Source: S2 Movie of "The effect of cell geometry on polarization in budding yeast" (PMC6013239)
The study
The authors simulate models of Cdc42 polarization in yeast-shaped 3D geometries and compare them with live imaging of budding yeast (Saccharomyces cerevisiae) of different shapes, treated with the mating pheromone alpha-factor and then with latrunculin A (LAT-A), which depolymerizes actin cables.

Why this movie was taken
It is one of three movies, each of a cell of a different shape (spherical, short projection, long projection); this one is the short-projection cell. The strain is cla4Δ bar1Δ and carries Ste20-GFP, a reporter for active Cdc42. Cells with projections were exposed to 1 µM alpha-factor for 90 min, then 50 µM LAT-A was added. Left panel: DIC; right panel: Ste20-GFP fluorescence of the same field, shown in grey. 60x objective, one frame every 2 min for 30 min after LAT-A; the printed clock runs from 00:00 to 00:30 (read as h:min). Each panel has a scale bar, probably 2 µm as in the matching figure; its length is not stated for the movie itself.

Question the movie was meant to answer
Where in the cell is the Ste20-GFP signal over the 30 min after LAT-A addition, and does its location change or stay the same?

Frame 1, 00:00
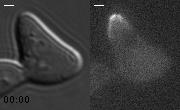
This yeast cell has been arrested and reshaped by mating pheromone, and its active Cdc42 is now concentrated at the tip of the projection it built. From other work, alpha-factor binds the receptor Ste2 and frees Gβγ, which recruits Far1 and the Cdc42 activator Cdc24. Cdc42-GTP then reinforces itself through a complex of Bem1, Cdc24 and a PAK kinase, and directs formins to assemble actin cables, which deliver secretory vesicles that extend the wall and membrane there. This strain lacks one such kinase, Cla4, so Ste20 probably takes its place in the loop. Without the Bar1 protease, the cell does not degrade the pheromone, so the stimulus should persist. Ste20, which binds Cdc42-GTP, serves as the readout, although Gβ and Bem1 can also bind it (PMC3718343).

After 90 minutes of pheromone, the cell body tapers into a short, blunt projection. Ste20-GFP is brightest at the apex and continues more weakly down both flanks, more distinctly along one, forming a cap rather than a spot. The rest of the body carries only faint, diffuse signal, probably the cytoplasmic pool, and shows no second cap. The adjoining cell has no clear cap in this plane.

LAT-A sequesters actin monomers, so cables should soon disappear. The experiment asks whether membrane-cytoplasm exchange and feedback can hold the cap at the tip without cables, or whether the cell's geometry makes it move.

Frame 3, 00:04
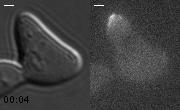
The cell keeps its active Cdc42 at the projection tip through the first four minutes of LAT-A, but the cap becomes smaller and less symmetric. Ste20-GFP retreats from the lower flanks and weakens on one side of the apex, leaving the strongest signal at the apex and the adjoining shoulder, on the flank that was already more distinct. The cap looks blurrier at 00:02, so focus may account for part of this change.

In other yeast work, LAT-A rapidly disassembles actin cables and patches (PMC2440520), so actin-based delivery and endocytosis are probably already failing. Membrane-cytoplasm exchange with Bem1-Cdc24 feedback could sustain the remaining cap, while Cdc42 at the weaker margins is inactivated and releases Ste20. The body's diffuse signal, compared with the background, does not rise, so any release is too small to detect there.

The projection does not visibly lengthen, and no second cap forms. Internal organelles, probably including vacuoles, have rearranged, so the cytoplasm remains mobile.

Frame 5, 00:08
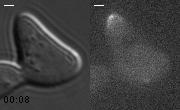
The cell still holds its active Cdc42 at the projection tip eight minutes into LAT-A, but the cap continues to weaken. Ste20-GFP remains strongest at the apex and adjoining shoulder, while its tail along that flank shortens between 00:06 and 00:08. The cap is therefore contracting more than travelling. If cables are gone, as expected, local Cdc42 activation by Bem1-Cdc24 and pheromone signalling probably still sustains the core, while inactivation prevails at its margins. Bleaching is an unlikely cause, because the neighbour and the cell body have not dimmed.

At 00:08 a small brightening appears at the rear margin of the cell body, far from the tip. It is faint but stands clearly above the noise, and it was absent at 00:06. Ste20 is probably gathering there where a little new Cdc42 is being activated, although one frame cannot show whether it will last, so it is not yet a second cap.

The projection does not lengthen, although organelles in the body continue to rearrange without a clear direction.

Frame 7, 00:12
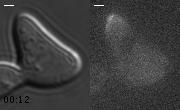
The cell still keeps its active Cdc42 at the projection tip at twelve minutes, but fewer Ste20 molecules remain concentrated there. The cap holds at 00:10, bright over the apex and adjoining shoulder, then dims by 00:12 to a small apical focus with a faint rim along the same flank. That flank rim is no shorter than at 00:08, so the tail's earlier shortening was not a steady retreat. The cap's peak has not travelled down the projection. Feedback probably still favours this site without cables, though less Cdc42 stays active. The body's diffuse signal does not fall with the cap, so bleaching is not the explanation; a focus shift could add to the dimming.

The small rear brightening of 00:08 is gone at 00:10 and no distinct cluster stands there at 00:12, so it was at most a short-lived cluster. In other yeast treated with latrunculin, polarity clusters repeatedly assemble and disassemble (PMC4728132).

Diffuse Ste20-GFP fills the projection and body, with a dimmer zone between them, perhaps where vacuoles exclude cytoplasm. Organelles keep shifting there. The projection does not extend and the outline changes by only a few percent, spread around the cell, consistent with stalled growth at the tip.

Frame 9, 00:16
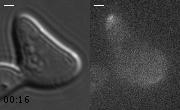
The cell still keeps its strongest active Cdc42 at the projection tip, but it may be starting a second site at the far end of the body. By 00:16 the apical cap has contracted to a compact focus and the flank rim has mostly faded. Meanwhile, a faint brightening at the rear margin at 00:14 becomes a thin arc along the membrane by 00:16. Its persistence over two frames and its rim-like shape make noise unlikely. The arc includes the place of the brief brightening at 00:08, so this stretch of membrane may have tried before.

In other work, yeast polarity clusters compete to recruit and retain polarity proteins from a shared pool (PMC4728132). Without cables to favour the tip, small clusters elsewhere could probably compete in this way. The narrow projection has much membrane per volume of cytoplasm, so it may resupply its cap less well than the roomy body. Ste20-GFP does not travel along the sides, which favours new recruitment over a sliding cap. The arc remains weak, and the membrane under it does not bulge.

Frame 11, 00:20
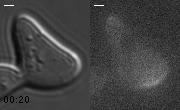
The cell has now switched its polarity: active Cdc42 has left the projection tip and gathered at the opposite end of the body. By 00:18 the rear arc outshines a fading apical focus; by 00:20 it is a broad crescent on the membrane, while the projection holds little more than diffuse Ste20-GFP. One site rises as the other falls while the neighbour's signal holds steady, so bleaching cannot explain the loss. A focus shift is also unlikely, since the wall's DIC contrast barely changes.

The two sites coexisted briefly, and no signal crossed the flanks between them, so the cap was probably rebuilt rather than moved. This fits winner-take-all competition: the rear cluster, fed by the roomy body's cytoplasm, probably drew Bem1-Cdc24 away from the tip. Uniform pheromone may have helped, because in simulations it destabilizes the polarity site and promotes relocation (PMC10569529). Geometry is not the only possible cause, as latrunculin makes clusters relocate in ordinary yeast cells too (PMC4728132). The rear membrane does not bulge, as expected if actin-based delivery is gone: polarity has relocated without local growth.

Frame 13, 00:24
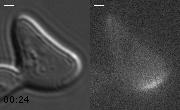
The cell is consolidating its new polarity site at the rear of the body, with no sign of returning to the projection. Between 00:20 and 00:22, Ste20-GFP brightens strongly in the middle of the rear crescent, while the arm that runs up the side of the body keeps about the same level. By 00:24 the cap has held its place and gained only a little more, so most of the strengthening came early. It has not become shorter. Positive feedback is probably raising active Cdc42 fastest at the centre, where it is already highest, rather than stripping the margins.

The last trace at the projection's apex weakens and does not build into a cap, while the diffuse signal in the projection stays about the same. That suggests the rear cap is not visibly draining this pool during these minutes. Bleaching may contribute to the fading apex but cannot explain the brighter rear cap.

The rear wall still does not bulge and the projection keeps its shape, so the old growth site survives only as geometry. Organelles keep rearranging without an obvious shift toward the new cap.

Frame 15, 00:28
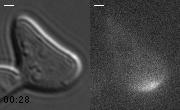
The cell maintains and then strengthens its polarity site at the rear of the body: the Ste20-GFP cap is essentially unchanged at 00:26, then brightens by 00:28 until its peak stands about a third higher above the body than at 00:24. It stays on nearly the same stretch of membrane, with a small shift along the wall. The cap has now held for about eight minutes, presumably without cables, so local recruitment and activation of Cdc42 probably more than replace the molecules that leave.

The projection's faint apical trace nearly disappears and forms no competing cap. With one site left, the winner probably keeps most of the shared Bem1-Cdc24, which would make a return to the tip unlikely unless something new favours it. The neighbour also dims slightly, so bleaching may account for part of the projection's loss, but it makes the rear gain more convincing.

The rear wall still does not bulge. Small dark structures just inside it near the cap, seen as fainter marks in earlier frames, become more distinct by 00:28. They could be organelles drifting into focus; DIC cannot show whether they are linked to polarity. The larger organelles stay on the other side of the body, so there is no general movement toward the cap.

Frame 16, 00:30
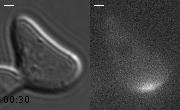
The cell ends the half hour with its active Cdc42 still at the rear of the body. The Ste20-GFP cap keeps the brightness and length it had at 00:28, and its centre lies slightly farther along the rear wall, toward the side where the neighbour adjoins. The projection keeps only a faint haze with no apical cap, probably residual cytoplasmic Ste20.

Over the movie, the signal held at the tip for about 14 minutes while weakening, then switched ends within about six. During the last ten it stayed at the rear, where its peak above the body more than doubled and its centre crept along the wall by about a fifth of the cap's length. The lag probably covers cable loss and slow erosion of the old cap; the fast switch suits competition through positive feedback. The lasting rear cap shows that this cell can hold polarity after LAT-A, but not at its projection. The roomy body favouring the rear fits the geometry idea, though one cell cannot prove it.

Small dark structures still lie along the inner rear wall. The cell has lengthened by roughly 5% since 00:00, steadily and without a bulge at the cap. This may be slow unpolarized growth, as reported for yeast in LAT-A (PMC2440520), though focus drift could add to it, so polarity remains uncoupled from visible local growth.

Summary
A yeast cell polarizes by concentrating active Cdc42 on one membrane patch. From other work, Bem1-Cdc24 feedback reinforces the patch and pheromone receptors bias its site, while actin cables deliver membrane and wall material for growth. Ste20-GFP reports the active Cdc42.

At 00:00, after 90 minutes of pheromone, the cell holds one cap over its short projection. During the next 14 minutes of LAT-A this cap contracts unevenly toward the apex and one shoulder, probably because inactivation outpaces recruitment at its margins. A small cluster flickers at the rear of the body at 00:08. A lasting arc starts there at 00:14 to 00:16, while the tip still holds a focus. By 00:18 the rear is brighter, and by 00:20 the tip cap is gone. The rear cap then persists until 00:30, more than doubling its peak above the body and creeping slightly along the rear wall without becoming clearly shorter.

This see-saw suggests competition for shared polarity proteins. The cell lengthens by only about 5%, steadily from the start, and the rear does not bulge, so polarity moves without visible local growth.

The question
Ste20-GFP changes location. It stays at the projection tip from 00:00 to about 00:14, occupies both ends at 00:16, and lies at the rear of the body, opposite the projection, from 00:20 to 00:30. The key frames are 00:00 and 00:12 (tip), 00:16 (both) and 00:24 and 00:30 (rear).

For this cell, the movie answers clearly where the signal is and that it relocates. The companion movies of a spherical cell and a long-projection cell show the cap staying where it began, which fits an effect of shape. The movie answers only partly how: no signal is seen travelling along the flanks, but a single plane at 2-minute intervals could miss it. It does not show that shape is the cause, because there is one cell of each shape, no untreated control and no direct view of actin. In ordinary yeast cells, latrunculin also makes clusters dissolve and sometimes relocate (PMC4728132).

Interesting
First, the brief brightening at 00:08 lies at the place where the rear cap later settles. It could be a failed early cluster or a site favoured by a cortical landmark. I am fairly confident it is real, as it stands well above the noise, but it lasts one frame and its link to the later cap is a guess. Faster 3D imaging, bud-scar staining and rsr1Δ cells could test this.

Second, the tip cap shrinks asymmetrically before the rear arc is convincing, so the old site may weaken first and release its rival. Weakening alone does not decide the outcome: the spherical cell's cap falls to about half by 00:18 and the long projection's cap also dims by about 00:12, yet both recover in place. Perhaps only in the short-projection cell did a rival win during the weak period. Imaging Bem1 or Cdc24 with Ste20 at short intervals, in many cells of each shape, would help.

Third, small dark structures lie inside the rear wall near the cap. They are clear at 00:22 and strongest at 00:28 to 00:30, with fainter marks earlier. They could be vesicles or organelles gathering near the new site, or just drifting into focus. I am confident they are there, but not that they are linked to polarity. Exocyst, secretory-vesicle and vacuole markers, imaged in 3D, would identify them and test the association.

